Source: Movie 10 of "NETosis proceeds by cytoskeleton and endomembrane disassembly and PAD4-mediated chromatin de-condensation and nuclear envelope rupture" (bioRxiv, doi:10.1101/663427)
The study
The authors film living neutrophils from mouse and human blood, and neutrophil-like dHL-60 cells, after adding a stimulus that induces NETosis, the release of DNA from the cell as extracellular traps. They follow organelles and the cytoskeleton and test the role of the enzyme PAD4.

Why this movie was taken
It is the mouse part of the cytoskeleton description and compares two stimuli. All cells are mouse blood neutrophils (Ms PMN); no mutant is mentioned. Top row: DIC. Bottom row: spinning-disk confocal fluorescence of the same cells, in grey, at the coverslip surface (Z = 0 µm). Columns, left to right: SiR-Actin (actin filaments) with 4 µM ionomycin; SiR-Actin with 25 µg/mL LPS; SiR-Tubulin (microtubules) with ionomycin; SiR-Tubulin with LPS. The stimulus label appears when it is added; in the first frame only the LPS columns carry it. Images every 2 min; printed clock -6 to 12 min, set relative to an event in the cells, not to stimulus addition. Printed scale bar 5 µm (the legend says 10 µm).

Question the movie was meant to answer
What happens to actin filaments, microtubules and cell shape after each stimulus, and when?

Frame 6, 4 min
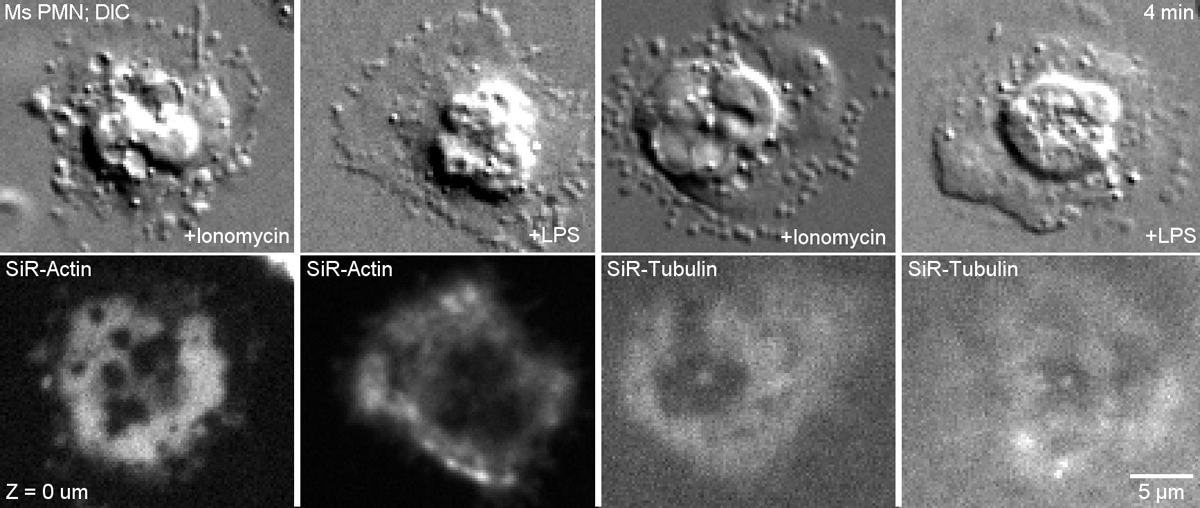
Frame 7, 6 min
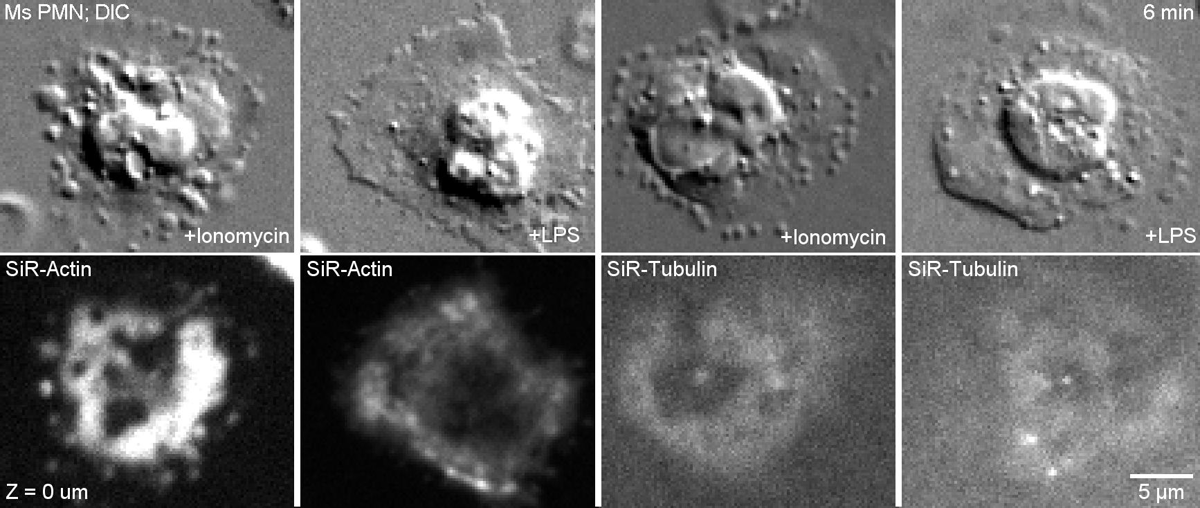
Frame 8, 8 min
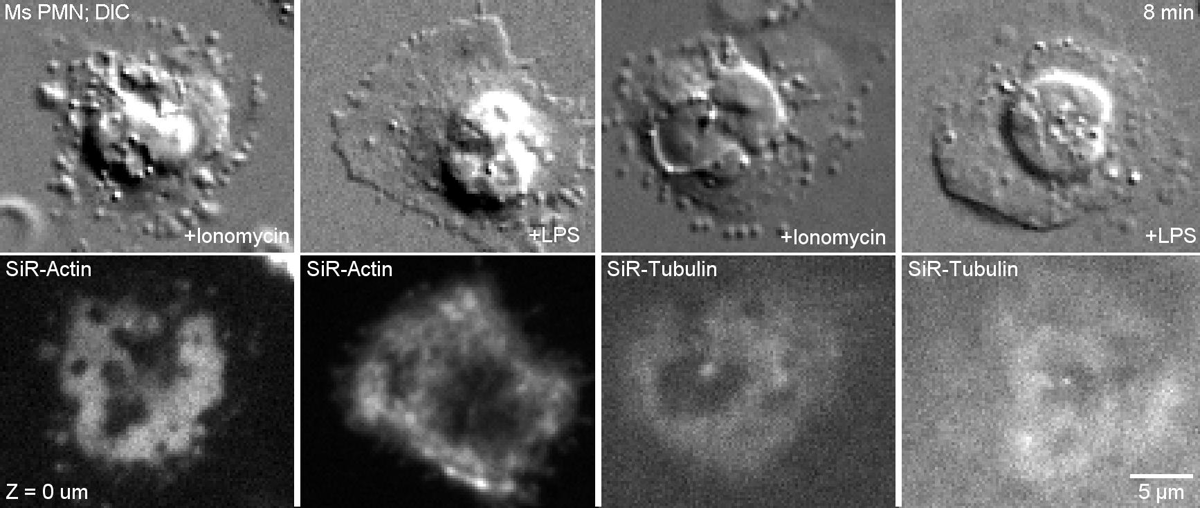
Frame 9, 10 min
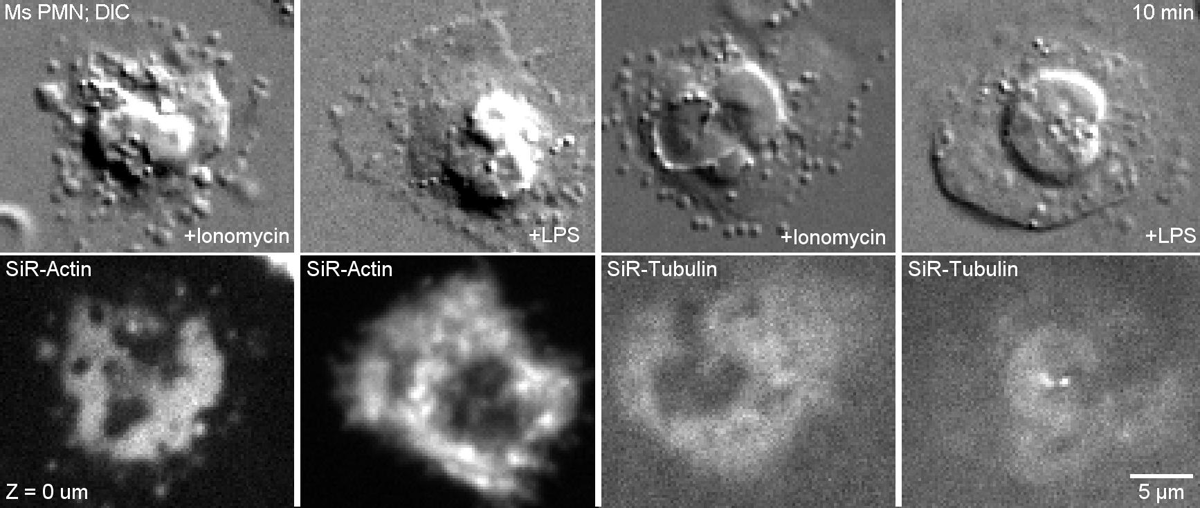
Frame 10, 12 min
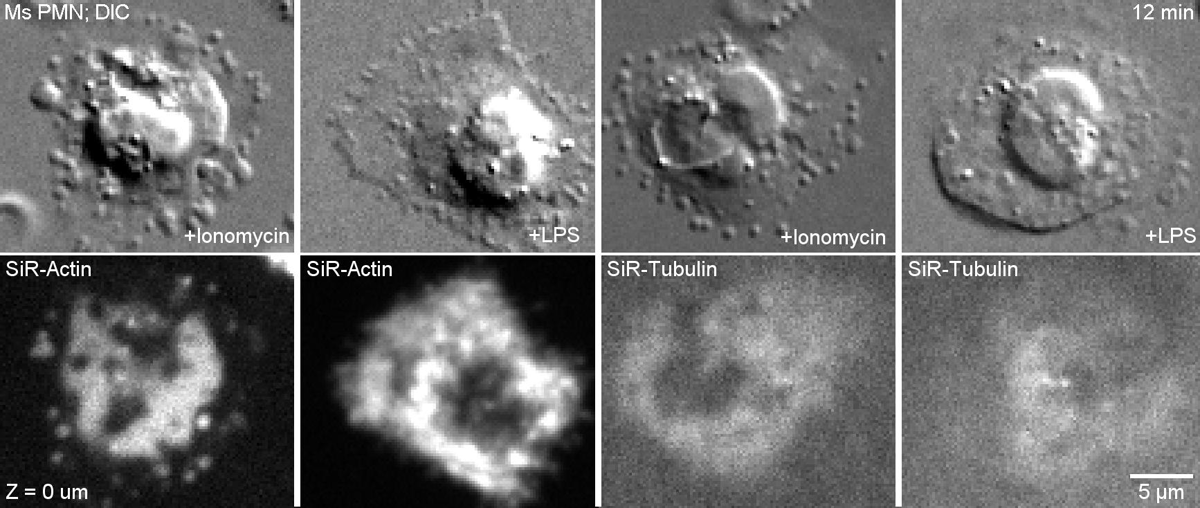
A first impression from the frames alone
Late second step after LPS: actin probe signal jumps about 10 min after the clock zero, in a nearly fixed pattern. Frames: from 8 to 12 min SiR-Actin roughly doubles across the base, while its patches, corners and dark centre barely move and the spread membrane edge in DIC gets fainter. The ionomycin cell shows a similar brightening much earlier (0 to 2 min), just after its cortex is lost. Inference: both stimuli may share one terminal step, such as a leakier membrane letting more probe reach leftover filaments, with LPS separating it from the earlier shape change and ionomycin compressing them together. The base settling closer to the coverslip, or new assembly, remain possible. The background does not predict a late rise in actin signal.

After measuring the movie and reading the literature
Late actin-dye brightening after LPS, cause unproven
In the one LPS-treated mouse neutrophil available, the actin dye nearly doubles in brightness between 8 and 12 minutes after the cell's shape change, but the image also becomes smoother, so a change in the depth being imaged is the likeliest of several untested causes, ahead of leaked-in dye or new actin.

What cannot be tested comes first: this file has one LPS-treated SiR-Actin cell, one plane, no reference object in its field, no tracer and no second actin marker. The cause of the late brightening is therefore inferred.

A neutrophil entering NETosis reorganises its actin, sheds membrane vesicles, and later leaks and releases DNA. The first reader suggested that late brightening after LPS reflects a leaking membrane admitting more probe, a step ionomycin would bring forward.

The brightening is seen in 1 of 1 cell. The mean over the base creeps up after 0 min, then rises 1.25-fold at 8 min, 1.66-fold at 10 min and 1.17-fold at 12 min. Background corners are flat. Patches keep their places, but dim and middle regions gain about 1.75-fold and the brightest 1.48-fold, and relative fine contrast falls by about a third. Smooth signal is added, most strongly at the centre, which was already filling in. The DIC edge fade is weak: frame 5 was nearly as low.

A change in sampled depth fits best, at about 45%. A smaller reversible rise with the same smoothing occurs at -4 min. Several measurements go against it: the rim does not broaden, blur plus gain leaves 14% unexplained, and the rise is much larger than the earlier one. The ionomycin recording flickers by about a third in one frame, but there bright pixels change most, unlike the LPS step; the final LPS step is uniform, as a gain would be.

The shared leak is not supported. The probe is membrane-permeable and was washed out before filming. Ionomycin cells brighten at 0-2 min, while calcein enters at 56-60 min in one mouse cell and about 70-84 min in one human cell. These are different cells, and one LPS cell took up calcein by 4-6 min, so leakage remains possible for LPS alone. New filaments are unlikely: no new pattern appears, and phalloidin falls after ionomycin in human cells.

Redistribution of probe already inside is the strongest biological rival. One human SiR-actin cell loses structure, then brightens diffusely as it contracts; one F-tractin cell does not brighten.

The paper's figures show the early ionomycin rise without discussing it; its LPS series stops at 0 min. The nearest paper opened, PMC7502743, has no late LPS rise. With one cell I rate this low.

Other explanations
1. Probe already inside is redistributed or freed (about 25%). FOR: smooth component over a persisting pattern; 1 of 1 human ionomycin cell loses structured SiR-actin, then brightens diffusely to saturation around 0 min; the F-tractin dHL60 cell goes diffuse without a rise (other cell type). AGAINST: nothing specific to the LPS cell; the human cell also contracts, so its rise may be compaction.
2. Leakier membrane admits more probe, the reader's shared step (about 10%). Test needed: tracer entry in the same cell; not available. FOR: calcein enters 1 LPS mouse cell by 4-6 min; loss of peripheral DIC contrast is the paper's permeabilisation sign. AGAINST: 10 kDa dextran, which coincides with that sign, entered 1 LPS mouse cell only at 42 min; the probe is membrane-permeable and was washed out before filming. For ionomycin, SiR brightens at 0-2 min but calcein enters at 56-60 min in 1 mouse cell, about 70-84 min in 1 human cell, and 18.5 +/- 14.5 min in 106 dHL60 cells. These are different cells with wide spread, so they weaken rather than exclude it.
3. Excitation or display change (about 12%). FOR: one-frame flicker in the ionomycin column; the uniform 9-to-10 step. AGAINST: flat corner SD; in the flicker bright pixels changed most, in the LPS 8-to-9 step least; persistence.
4. New actin assembly (about 8%). FOR: intensity rises. AGAINST: no new pattern, lower relative fine contrast. Phalloidin falls in shedding human PMN after ionomycin; LPS was not tested there.

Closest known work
Nearest opened: PMC7502743, same group's reply. Same: actin probes including SiR-actin become reduced and homogeneous in NETosis; cell height increases after stimulation; phalloidin falls globally in ionomycin-treated human PMN. Differs: no late rise after LPS. What would be left as new is only the late step in 1 LPS mouse cell. PMC6138659 (opened): SiR-actin more prominent for 30 min after PMA, then lost by 90-180 min; fixed human cells, other stimulus, rise before disassembly. PMC4471680 (opened): elastase degrades F-actin; no late brightening in passages read. PMC10418979 (opened): phalloidin after PMA/A23187; early reorganisation in passages read. Not opened: PMC7132277 and PMC7502762 (unavailable), PMC12684325. Searches in checks gave no match for the late step.

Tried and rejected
Display rescaling: unlikely, corner SD flat. Duplicate or spliced frames: none suggested by frame-to-frame correlations and shifts. xy drift: several pixels, corrected. Saturation: too little to create the rise. Plain in-plane blur plus gain: explains 86% of frame 9 versus 97% of frame 10, which counts against simple defocus too. Neighbour-cell control: only in the ionomycin column and partly saturated, so no intensity reference exists for the LPS cell.

